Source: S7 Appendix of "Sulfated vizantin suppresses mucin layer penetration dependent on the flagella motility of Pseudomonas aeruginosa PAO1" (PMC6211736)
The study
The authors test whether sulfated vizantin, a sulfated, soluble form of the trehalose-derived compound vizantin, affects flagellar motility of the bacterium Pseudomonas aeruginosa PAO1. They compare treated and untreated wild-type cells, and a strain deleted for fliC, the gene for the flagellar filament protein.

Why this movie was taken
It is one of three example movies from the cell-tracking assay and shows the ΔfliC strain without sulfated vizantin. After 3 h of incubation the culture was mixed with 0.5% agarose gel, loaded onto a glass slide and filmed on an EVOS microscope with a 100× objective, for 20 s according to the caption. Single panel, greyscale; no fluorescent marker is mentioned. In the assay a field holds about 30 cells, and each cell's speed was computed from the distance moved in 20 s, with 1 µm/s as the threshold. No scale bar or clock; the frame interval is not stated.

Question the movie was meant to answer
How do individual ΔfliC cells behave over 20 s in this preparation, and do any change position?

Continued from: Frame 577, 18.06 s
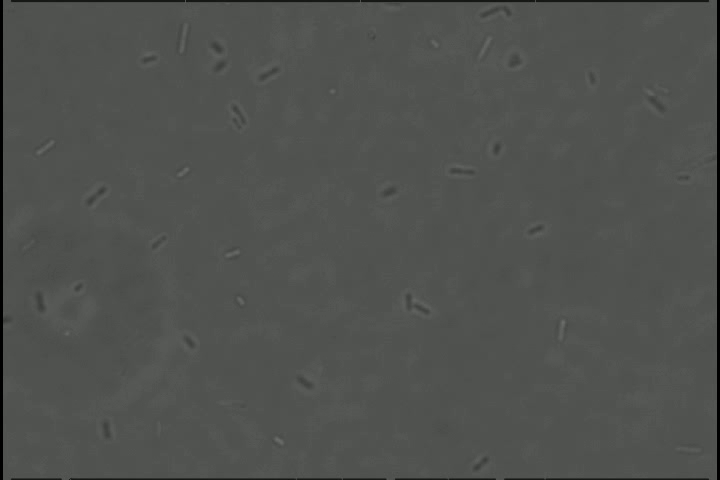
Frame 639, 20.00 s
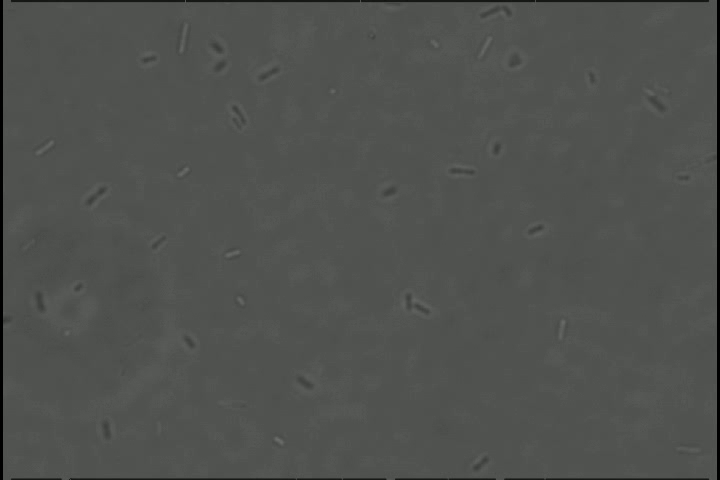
The ΔfliC cells did not swim or make a visible step over these last 1.9 s, so the full 20 s window ends with every cell I can follow far below 1 µm/s. The lower-edge rod keeps its new angle instead of swinging back, which suggests that it settled into a new resting place in the gel or on the glass. The long rod, the blurred cell near it, the side-by-side rods and the angled pair end where they began.

For this field, then, no cell changes position by more than a small fraction of its length. Losing the FliC filament explains why none swims, and the untreated wild-type movie supports this, since several cells swim in the same stated preparation. The missing Brownian wandering needs a second cause, probably trapping in the agarose or adhesion to glass, which also holds many wild-type cells. ΔfliC cells in plain liquid, which should jostle and turn without swimming, would show how much the preparation contributes.

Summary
*Pseudomonas aeruginosa* normally swims by turning a polar flagellum, whose long FliC filament converts motor rotation into thrust. These ΔfliC cells lack that filament, so even if the motor and hook still turn, they have no effective propeller. Type IV pili probably remain, but they usually need a surface and pull only slowly.

At 0.00 s, some 30 to 40 cells lie scattered at all orientations. Through 20.00 s the same cells occupy nearly the same places, with no swimming, reversals, clear pilus-driven steps or shared drift, and sharp and blurred rods keep their contrast, so movement in depth is not evident. Two small changes stand out. A long bright rod near the upper edge creeps along its axis by about 6% of its length, mostly in the first 11 s. The rod nearest the lower edge turns by about 8 degrees between about 16.3 and 18 s and stays there. Faint outlines vary with compression.

The cells are stiller than loss of the filament requires, since free, unpropelled rods would wander and turn within seconds. Agarose probably traps them, or they adhere to glass. Motor rotation, metabolism and growth cannot be judged from this.

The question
Individual ΔfliC cells stay where they are: none swims or travels over 20 s. The largest net shift found is probably about 0.2 µm (no scale bar, so judged from rod length), roughly a hundredth of the 20 µm needed to score 1 µm/s. The intermediate frames argue against excursions that cancel out.

For this field, the movie answers the question clearly, assuming the time labels are right and excepting the faintest cells. It answers the cause only partly. The study's untreated wild-type movie, from the same stated preparation, shows several cells swimming, some turning in place and others fixed. That favours the missing filament as the reason none swims here, while the gel or glass best explains the lack of Brownian motion. One field cannot exclude rare movers or a firmer gel in this sample.

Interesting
1. Cells at apparently different depths show no Brownian wandering. This could mean the gel grips each cell, so filament loss and confinement both contribute to low displacement; in other work, wild-type cells trapped in soft agar swing their filament between pore openings before escaping (PMC13188907), which these mutants could not do. I am confident of the stillness, moderately of gel trapping. Test: track similar-sized beads and ΔfliC cells across agarose concentrations and in liquid, beside wild type.

2. Several cells lie in close pairs and keep that arrangement throughout, and at least three rods, one in mid-field, one at the lower edge and one to the left, keep a constriction at mid-length in every frame. The constricted rods may be dividing, and the pairs could be daughters that have not separated or chance neighbours. Confidence is moderate for division, low for kinship. Test: membrane dye, time-lapse through division, and pair counts against wild type and a complemented strain.

3. The lower-edge rod's single turn and the upper rod's slow axial creep show that the hold is not rigid everywhere. A loose pocket, slow gel relaxation or a weak pilus pull could each do this. Confidence is high that the turn occurred and low for its cause. Test: embedded beads to report gel relaxation, comparing ΔfliC with ΔfliC ΔpilA.

